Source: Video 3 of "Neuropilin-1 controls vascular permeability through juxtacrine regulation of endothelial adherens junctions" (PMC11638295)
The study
The authors delete the VEGFA co-receptor neuropilin-1 (NRP1) in mice, either only in endothelial cells or globally, and test how this affects the vessel barrier response to VEGFA in different tissues.

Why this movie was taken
It is the control for the global knock-out experiment. The mouse is an Nrp1 fl/fl, Actb-Cre-negative littermate, so NRP1 is intact. The ear dermis of the living, anaesthetised mouse is filmed by single-photon microscopy. FITC-dextran of 2000 kDa was injected into the tail vein; the pseudocolour shows its fluorescence, with warmer, brighter colours meaning more signal. About 0.1 µl of VEGFA164 (100 ng/µl) is injected into the dermis with a fine capillary needle. Single panel. No clock or scale bar is visible in the frames supplied; frame interval and scale are not stated.

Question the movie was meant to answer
How is the circulating dextran distributed relative to the vessels over time after VEGFA injection, and if that changes, when and where?

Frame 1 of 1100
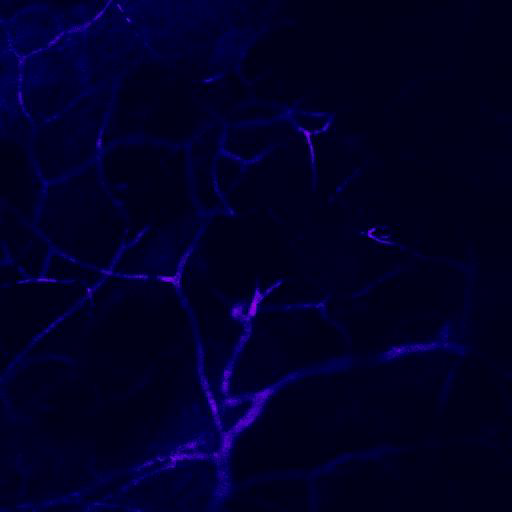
The dermal microvessels of the ear are holding the 2000 kDa dextran inside them. The tracer outlines a capillary mesh and the wider branches it joins, while most of the tissue between them stays dark. The broad trunk fed by several tributaries is probably a collecting venule, although a plasma tracer alone cannot separate venules from arterioles.

Endothelial cells line these tubes and seal to one another through VE-cadherin adherens junctions and tight junctions. Water and small solutes cross readily, but a dextran this large should escape only where junctions open into real gaps. In other work, VEGFA binds VEGFR2, with NRP1 as co-receptor, and Src-family signalling then loosens VE-cadherin contacts, mainly in venules and capillaries. This littermate keeps NRP1, so the movie tests the intact response to VEGFA164, the isoform that binds NRP1 well.

At present the barrier looks closed at this tracer size. A small rounded bright spot beside a branching vessel near the middle could be a vessel bending through the focal plane or a little leaked dextran; its later growth would tell. The faint haze in one corner is probably out-of-focus vessels or tissue autofluorescence. Nothing here shows whether VEGFA has been delivered yet.

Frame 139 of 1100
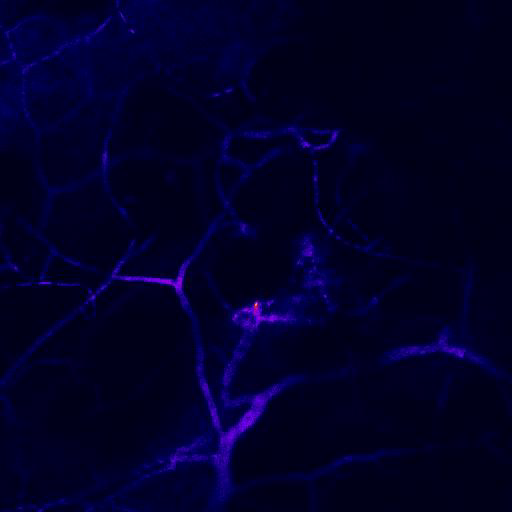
Dextran has begun to appear outside the vessels at two neighbouring places, so the barrier has probably been breached there. The first is a patch along the fine vessels seen beyond the central branch at frame 47: a soft blob forms there between about frames 119 and 125. Ragged, diffuse signal around the tip of the central branch follows from about frame 129 and is strong by frame 139. Neither was present at frame 113, so the change was abrupt. The rest of the mesh and the large trunk keep sharp edges and dark surroundings.

Tracer this large needs real gaps, either VEGFA-loosened junctions or vessel walls torn by the needle. The tissue is clearly being disturbed: upper vessels shift while the lower trunk stays put, and at about frames 131 to 135 the near part of the right-hand vessel vanishes and then returns, probably pressed or shaded by the needle. Focus also varies. Two abrupt, adjacent sites cannot separate injury from signalling; later leak at separate, untouched vessels would favour VEGFA.

The earlier rounded spot dimmed and returned with its branch, so it was more likely a vessel bend than leaked dextran.

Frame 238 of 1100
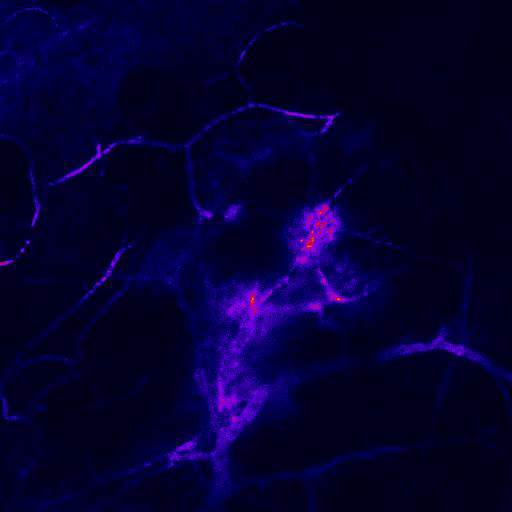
The vessel barrier is now failing progressively along the central branch and the fine vessels feeding it. Between about frames 157 and 187 the lower trunk dimmed while the capillary loop sharpened, and at frame 189 the view of the upper tissue changed abruptly and lastingly, probably from the needle or injected fluid. The early patch at the fine vessels hardly grew until then. Afterwards extravascular dextran rose steadily: a grainy cluster grew at the fine vessels, a halo widened around the branch tip, and by frames 205 to 238 further patches had formed down to the confluence with the trunk. A small separate patch also grew from about frame 215 inside the capillary loop, next to the lower end of its descending limb.

Several foci fit endothelial junctions opening, as VEGFA-VEGFR2-NRP1 signalling would predict. Needle injury may explain the first spill, but a single tear explains this gradual, multi-site growth less well; in a similar ear-dermis preparation, microinjected VEGFA164 caused leak and PBS did not (PMC6048163). Dextran tracking along the outside of the branch could still look similar. The large vessel to the right and the distant capillaries keep their edges, so the leak is local. The faded left branch is probably out of focus, so its barrier cannot be judged.

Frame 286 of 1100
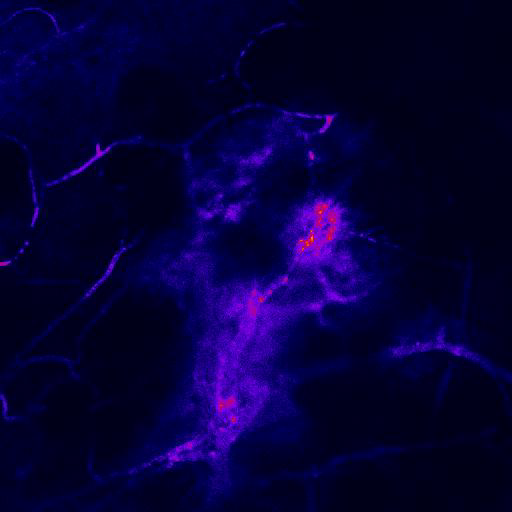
Leak is now coming from more of the local network and merging into a continuous extravascular pool. Dextran spreads outward on both sides of the central branch, so its trunk is now only a faint streak within haze. Dextran this large diffuses slowly through collagen, so outflowing plasma probably helps carry it.

Inside the capillary loop, the small patch at the lower end of the descending limb is joined by others, and the haze between them nearly doubles from frame 239. Dark tissue still lies between parts of this area and the central leak, suggesting local junction opening rather than spread from one tear. The descending limb also fades, perhaps because swelling moves it out of focus.

The right-hand vessel starts to leak as well: faint haze appears along its wall from about frame 250 and has more than doubled there by frame 286, with dark tissue still separating it from the main pool. A distant second source favours VEGFA signalling, although needle damage and tracking out of plane remain possible.

The fine-vessel cluster enlarges only modestly but keeps its bright core, consistent with continuing supply. The lower-left tributary looks more ragged, while capillaries farther left stay sharp, so the response remains regional.

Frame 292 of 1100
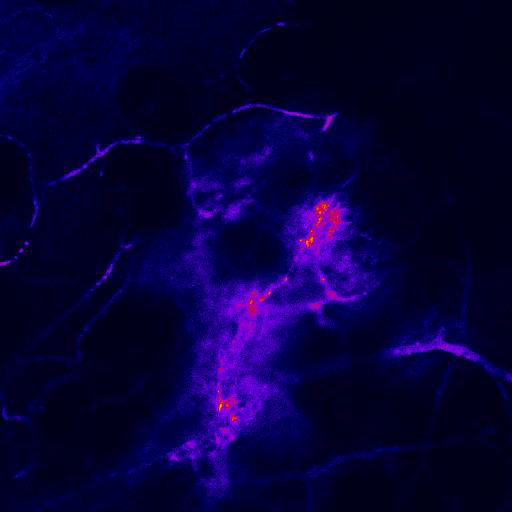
The leak itself has probably not changed much over these few frames. Vessels and leak sites changed together at frame 288 and largely reverted by frame 292, which fits a brief shift in the depth being imaged rather than junctions opening and resealing.

That shift shows the leak has depth. At frame 288 the descending limb of the capillary loop is a continuous, dextran-filled tube, so its earlier fading was focus rather than lost flow. Two intense foci sit on or beside its wall, one with dextran fanning into the adjacent tissue. This makes the limb a likely local source for the patches inside the loop and strengthens the case for several openings. Strong foci also mark the branch points of the central vessel, perhaps where gaps cluster, although overlapping vessels could add signal.

Dextran borders but does not fill the rounded dark area between these vessels, probably a hair follicle or gland whose compact cells exclude it.

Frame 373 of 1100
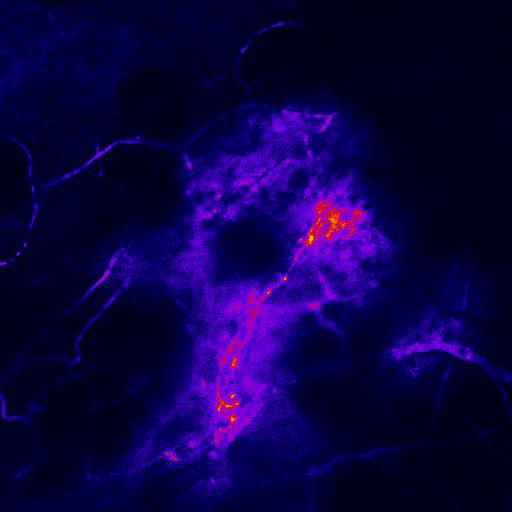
The leak is still growing, and the separate source at the right-hand vessel is now well established. Dextran has spread gradually as haze on both sides of that vessel, with dark tissue between it and the central leak. A source set apart like this favours VEGFA reaching and opening junctions across the region over one needle tear.

Inside the capillary loop, the isolated patches merge into a broad pool between about frames 319 and 359, reaching the upper arch. The arch itself fades, from a focus shift or less dextran-filled flow. A thin dark line crossing this pool excludes tracer, perhaps a collagen bundle, nerve or unperfused vessel.

The fine-vessel cluster widens and reaches its brightest level yet at about frames 360 to 373. The beaded vessel that joins it to the central branch, already visible earlier, stays filled and brightens for a time before dimming slightly. From about frame 345 haze also gathers at the tips of the left pair, while the far-left capillaries stay sharp. None of the larger pools has begun to clear.

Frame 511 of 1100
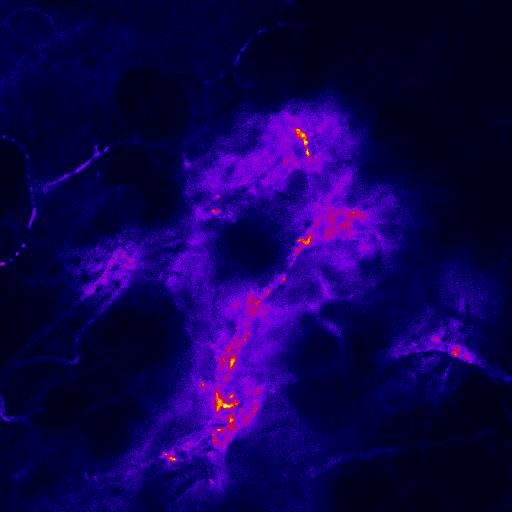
The leak is now spreading leftward, while the oldest leak site begins to fade. The haze at the left pair's tips, under way since about frame 345, thickens into a grainy cloud by frame 465, with dark islands that are probably cells or fibres excluding dextran. The cloud becomes brighter than the tissue between it and the central pool, so the pair's own junctions are probably leaking, not just receiving spread. Fainter haze also builds from about frame 430 to 450 below the diagonal far-left capillary, which itself stays sharp. The right-hand vessel feeds a wider haze on both sides and gains bright foci on its wall by frame 511.

By contrast, the fine-vessel cluster loses its sharp, bright core after about frame 400 and is about a quarter dimmer by frame 511, and the pools around the central branch stop rising at about frame 475. Escape there has probably slowed below the rate of spreading, through partial resealing or reduced flow, although focus drift could contribute. Its feeding end stays bright, as do the central branch points.

Inside the loop, a short beaded segment brightens steadily. Plasma trapped between packed red cells in a slowed capillary could look like this, as could dextran collecting along its wall.

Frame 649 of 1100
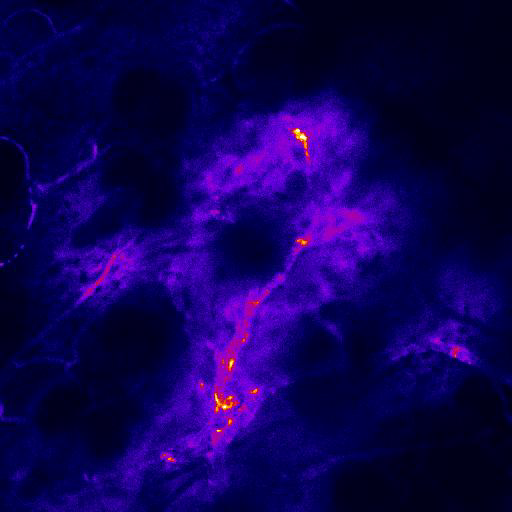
The leak has passed its peak in the central network but still fills its margins. Dextran in the central pools falls by nearly a tenth between frames 511 and 649, and the fine-vessel cluster keeps softening, while signal in the surrounding tissue rises by nearly a fifth. Beside the right-hand vessel the haze levels off, but farther out it still increases. Escape at the first sites has probably fallen below the rate of spreading as junctions partly reseal, VEGFA is depleted or tissue pressure rises. Focus drift and bleaching could contribute, but not explain the opposite trend at the edges.

The haze below the diagonal far-left capillary more than doubles. That vessel keeps its edges, and partly dark tissue separates the haze from the left pair's cloud, so its source could be this capillary, a vessel out of plane, or tracer seeping through loose matrix. Fainter haze now also rises above that capillary and, from about frame 500, as a separate grainy patch beyond the loop.

One vessel of the left pair brightens and fades repeatedly, which fits shifts in focus or intermittent flow, not repeated opening and closing of junctions. It still holds dextran within the cloud, so leaking has not emptied it. The branch-point foci stay fixed, and another strengthens beside the lower central branch. Such persistence suggests dextran held in stalled plasma or at the vessel wall, so bright foci need not mark active gaps.

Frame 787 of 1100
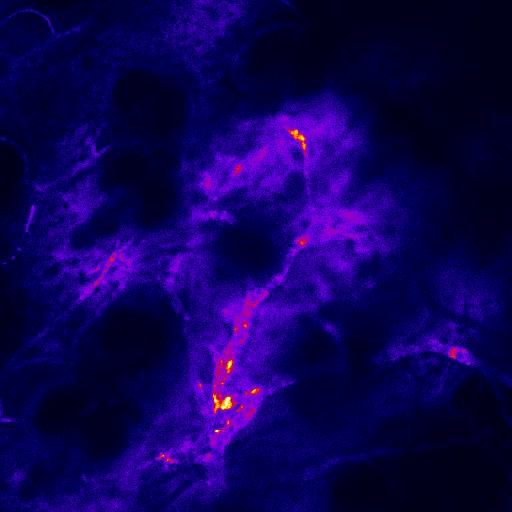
The central leak declines slowly, by somewhat under a tenth since frame 649, while extravascular dextran keeps building at the edges of the region. The pools around the central branch and inside the loop keep almost the same outline, so escape there is probably now slightly outweighed by spread and clearance.

At the left margin, the haze below the diagonal capillary thickens further and joins the left pair's cloud more closely. Haze above the capillary grows by about half and shows as streaks near its upper end. Dextran on both sides makes this capillary a likelier source, though seepage from the cloud still fits. The capillary dims a little and the neighbouring curved one fades from about frame 718, while the arc farther up brightens. That suggests a local focus shift or reduced flow, rather than loss of circulating tracer.

The separate grainy patch beyond the loop goes on brightening at a steady pace, with dark tissue between it and the main pool. It could be late junction opening farther out, or a deeper pool filling. Meanwhile the beaded segment inside the loop loses about a quarter of its peak brightness, so the dextran held there is being released or washed on. Faint haze persists below the right-hand vessel.

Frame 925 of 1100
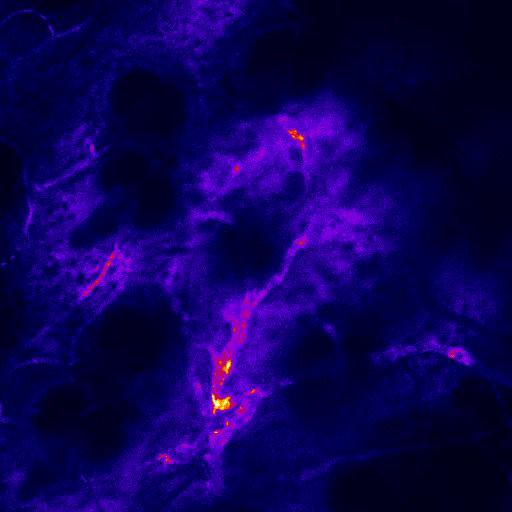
The leak has stopped growing as a whole. Dextran in the central pools falls by about a tenth from frame 787, most clearly around the fine-vessel cluster, and signal in the surrounding tissue levels off at about frame 855. Escape has probably fallen below the rate of spreading and clearance at the first sites, which fits partial junction resealing or spent VEGFA. In earlier work in this tissue, VEGFA-opened sites leaked for only about 6 to 12 minutes before closing (PMC6048163). Bleaching of trapped dextran or focus drift could also dim the pools. The haze around the right-hand vessel weakens too.

The vessels themselves still hold dextran. The curved far-left capillary regains signal and the diagonal one sharpens, so their earlier fading was temporary, from focus or interrupted flow. One vessel of the left pair flickers, then shows as a smooth, continuous line within its cloud, and the beaded link to the central branch looks more even, perhaps through clearer focus or steadier plasma filling.

Only the outermost tissue, beyond the loop and above the diagonal far-left capillary, still brightens, so late leak or slow outward spread continues there. The pools persist, so barrier recovery, if under way, has not yet cleared the tissue.

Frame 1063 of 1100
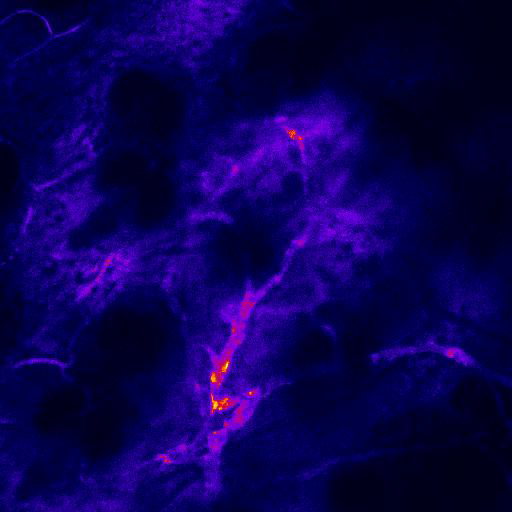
The leak is now receding slowly. Dextran pools around the central branch and inside the loop keep nearly the same outline, but their summed signal falls by about a sixth from frame 925, against about one sixteenth in the surrounding tissue. No new leak site appears. Escape no longer replaces what spreads, clears or bleaches, so most junctions have probably closed or the VEGFA is spent, leaving much of the dextran trapped in the collagen matrix.

Vessels outside the strongest leak still carry tracer. The upper-left arc keeps brightening, the far-left capillary and lower-right vessel hold nearly steady, and from about frame 1005 a curved capillary below the left pair becomes a sharp, continuous line, partly through focus. This makes depletion of circulating dextran a weaker explanation for the decline, although the far end of the right-hand vessel has faded, from focus or less flow.

The central branch stays filled within its haze, and its lower foci persist, one on the opposite wall strengthening while the branch-point focus weakens slightly. Such slow redistribution fits plasma or dextran held locally. The left pair's vessel fades, returns and fades again, as before. The patch beyond the loop barely changes, so late outward spread has also slowed.

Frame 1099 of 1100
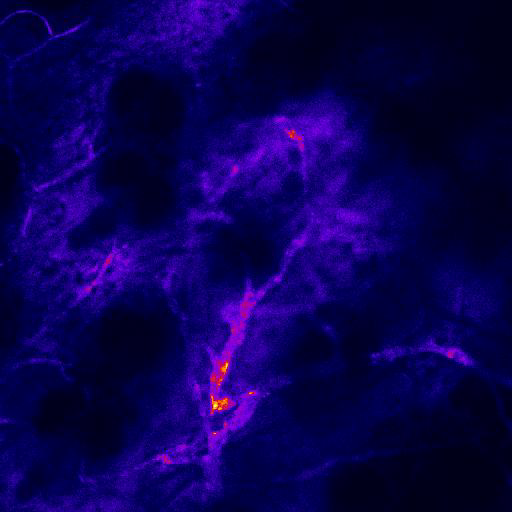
The leak ends the movie in slow retreat. The pools keep their outlines and none clears, but the central ones fade a little further, to about three fifths of their peak at frame 475, while the surrounding tissue keeps about nine tenths of its own later peak. No new site opens. Tracer this large probably stays caught in the collagen matrix after most escape has stopped.

The curved capillary below the left pair fades from about frame 1081, partly returns at frame 1097 and dims again, so its filling or focus is unstable and says little about circulating tracer. The upper-left arc stays continuous, which still argues against complete tracer loss, though a filled vessel need not be flowing. One focus on the lower central branch weakens while its neighbours persist, probably as held plasma or dextran redistributes.

Overall, these NRP1-intact vessels leaked first around the fine vessels and central branch, then at separate vessels and farther out, and later slowed. That sequence fits regional VEGFA-driven junction opening followed by closure, but this movie alone cannot exclude a contribution from injection injury or show that NRP1 was required.

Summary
Dermal endothelial cells hold 2000 kDa dextran in the plasma while their junctions are closed; in other work, VEGFA acting through VEGFR2 and NRP1 loosens VE-cadherin contacts. At frame 1 the capillary mesh and its probable collecting venule retained tracer. Dextran first appeared outside at fine vessels beyond the central branch (frames 119 to 125) and then at the branch tip (by frame 139). It hardly grew until the upper tissue changed abruptly at frame 189, probably from the injection; leak then grew from several foci and merged into a pool by frame 286. Separate leak appeared inside the capillary loop (from about frame 215), at the right-hand vessel (about 250), at the left pair (about 345), at the left margin (about 430) and beyond the loop (about 500).

The central pools peaked near frame 475 and fell to about three fifths of that by the end. The surrounding tissue kept filling until about frame 855 and lost only about a tenth. Escape at the first sites therefore probably stopped while dextran spread outward, which fits junction resealing, spent VEGFA or tissue pressure; none was measured. In similar ear-dermis experiments, leak sites closed within about 6 to 12 minutes (PMC6048163).

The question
The movie answers this partly. Dextran lies inside the vessels at frame 1, appears outside around the fine vessels and central branch by frame 139, and forms a broad pool there by frame 286, when the loop and right-hand vessel are also leaking. By frame 511 it surrounds the left pair and reaches the left margin; by frame 787 it also lies above the far-left capillary and in a patch beyond the loop. Clear haze covers about a tenth of the field at frame 286 and over a third at its widest, near frame 855. Frame 1099 shows dimmer pools with largely the same outline, while the upper-left arc and the lower-right vessel show little surrounding haze.

Where and in what order are clear. Real times are not, because the frame interval and moment of VEGFA delivery are unknown. Focus shifts, needle injury and the lack of a vehicle or knock-out comparison here limit the cause.

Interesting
1. Leak sites follow different courses. The fine-vessel cluster peaks at about frames 360 to 375 and has lost over half its brightness by frame 1099, whereas the tissue above the far-left capillary rises almost to the end. Junctions near the injection may reseal first, or dextran may simply move outward. I am sure of the pattern, less of the cause. A second dextran colour injected late would mark vessels still leaking, with flow imaged alongside.

2. Bright foci persist at the lower central branch from frame 511 to frame 1099, while the beaded segment inside the loop loses half its peak brightness. The foci could be stalled plasma, dextran held in the wall or uptake by perivascular macrophages. The persistence is fairly certain, its meaning speculative. Volume imaging with endothelial, pericyte and macrophage reporters, plus red-cell tracking, would separate these.

3. Rounded areas stay dark as dextran surrounds them, most clearly beside the central branch. They are probably hair follicles or glands that exclude tracer and may steer its spread, though depth could mislead. Second-harmonic collagen imaging with an epithelial reporter, and a smaller dextran, would test this.

